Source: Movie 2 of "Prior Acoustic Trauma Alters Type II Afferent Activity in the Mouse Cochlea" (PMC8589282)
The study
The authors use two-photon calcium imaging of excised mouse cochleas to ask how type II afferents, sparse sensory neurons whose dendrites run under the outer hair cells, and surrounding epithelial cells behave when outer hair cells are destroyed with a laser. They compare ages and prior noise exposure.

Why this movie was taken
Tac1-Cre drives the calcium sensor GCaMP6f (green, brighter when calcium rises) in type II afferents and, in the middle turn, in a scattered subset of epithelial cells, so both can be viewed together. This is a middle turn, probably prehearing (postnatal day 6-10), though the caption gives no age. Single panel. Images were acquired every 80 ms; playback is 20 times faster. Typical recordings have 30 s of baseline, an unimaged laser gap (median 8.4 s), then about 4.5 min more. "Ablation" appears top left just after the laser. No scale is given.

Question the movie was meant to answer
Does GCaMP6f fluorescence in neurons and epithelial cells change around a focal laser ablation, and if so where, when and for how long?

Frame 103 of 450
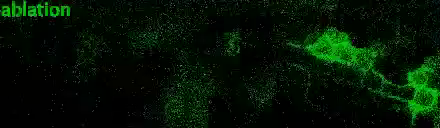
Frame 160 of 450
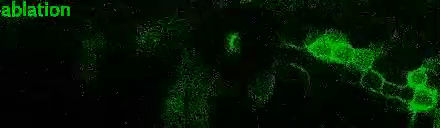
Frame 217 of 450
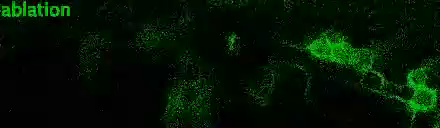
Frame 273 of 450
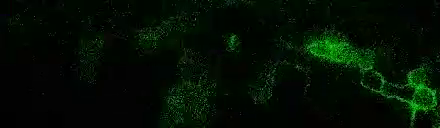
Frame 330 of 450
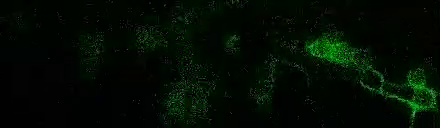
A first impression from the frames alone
A bent, neurite-like process stays bright while adjoining cells recover. Seen: the stem and lower strand form a continuous bent line. They keep their signal to the last frame and stand out more clearly as the touching cell bodies and upper strand fade. Established: a crosswise-to-lengthwise turn fits a type II fibre, and reported type II responses decay over tens of seconds. Inference: this could be lasting calcium loading of a damaged or strongly driven neurite. Slow drift that brings a thin process into focus could look the same.

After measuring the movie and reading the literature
One nerve fibre dims later than its neighbours
After laser damage, one bent sensory fibre that the authors had already outlined keeps most of its glow while other fibres and most nearby cells dim, but the clip probably ends about 20-30 seconds after imaging resumed, so it cannot show abnormal persistence.

Two tests that would settle this cannot be run on the movie: a calcium-independent marker to exclude focus change, and a stain to prove the line is a nerve fibre. What follows is what the pixels and the paper allow.

Type II afferents run crosswise toward the outer hair cells and turn along the rows. The first reader saw such a bent line stay bright after laser damage while its neighbours dimmed. That is there. Measured above local haze, all 7 segments along this process keep at least 0.75 of their height to the end, against none of 6 segments of other lines. Of 12 cells, 10 keep 0.37 or less of their rise, but two tall cells keep 0.65 and 0.73. So this is one slow process, not neurons outlasting epithelium in general. The stem does fade by other measures, to 0.72-0.75 by line area and 0.59 by raw trace.

The authors already treat it as neuron. Figure 7A is this field, and the process lies within outlines of responding neuronal segments.

"Lasting" is the weak word. Matching the cells to Figure 7B gives 0.070 s per frame, bootstrap 0.055-0.090, although single cells scatter widely. Movie 3 supports the stated 80 ms, because at that rate its re-rises fall at 97-100 s and 137-138 s, where Figure 9B has its steps. Figure 2 gives 3,750 frames for a full recording. The clip therefore probably ends 19-31 s after imaging resumes, before an average neuronal response of about 50 s would finish. It cannot show abnormal loading. The segment is also about 100 micrometres from the ablation, which makes direct laser injury unlikely (inference).

Focus remains a live contributor. Near the process, lateral drift is at most 0.25 px and widths are mostly steady. But three lower-strand segments rise, the left cluster shifts by up to 1.55 px, and another set of lines was visible before the laser.

Unequal decay between neuronal segments within a field is already plotted in Figures 3C, 4B and 8B, under differing conditions. What is left as new is a strand-level comparison of one process in one movie. Movie 3 is mixed: one neurite halves later than the epithelium, another earlier. Movie 1 lacks the sensor.

I conclude that this is probably an ordinary type II damage response, slower in one process than in its neighbours, cut off by a short clip and perhaps sharpened by focus. Calcium, cause and mechanism are untested.

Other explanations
1. Focus or tilt drift: about 35% as a contributor, 15% as the main cause. For: lower strand rises while the stem holds or falls; different lines visible before the laser; left-cluster image shifts up to 1.55 px. Against: widths mostly steady; lateral drift near the process 0.25 px or less; line bright from the first post-laser frames. No z data, so not excluded.
2. Abnormal, lasting calcium loading of a damaged neurite: about 5%. Not testable in this short clip. Segment is roughly 95-105 micrometres from the ablation (inference from the scale bar), so direct laser injury is unlikely.
3. Supporting-cell border, not neurite: about 10%. For: parts ring cell bodies. Against: authors' outline, crosswise-to-lengthwise course. No stain of this tissue.
4. Fading haze only: rejected as the whole cause, since line height above local haze still splits 7/7 against 0/6; it does add to the visual impression.

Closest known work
Nearest: PMC8589282 (opened, source). Same: this field, the process identified as type II, and unequal decay among neuronal ROIs plotted for other fields. Left as new: only the strand-level comparison in this clip (7/7 against 0/6 segments), one process.
PMC10899329 (passages opened): review by the same line of work; similar neuronal and epithelial durations; no strand-level comparison in the passages read.
PMC8455828, PMC6484507 (titles and abstract openings only): epithelial calcium and OHC-afferent development. Liu et al. 2015 known only through the source paper (90% current decay 58.5 s).

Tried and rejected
'Neurons outlast epithelium' as a general account of this clip: dropped, because 6 of 6 other line segments fade to 0.24-0.63 and 2 of 12 cells keep 0.65-0.73.
A 300 s clip or 30 s baseline: poor kinetic match (rms 0.54-0.75 at 0.30 s/frame or more). Of three cell subsets in a check only one fitted best at 0.080; the other two gave 0.065. Movie 3's clock supports 80 ms.
First Fig 7A overlay by simple scaling was misregistered and its ROI values were dropped; affine registration used.
Clipping and repeated frames: none.
Unresolved: the caption's 4 s label and 20x speed do not fit 171 label frames at 80 ms; the encoded playback rate was unavailable.

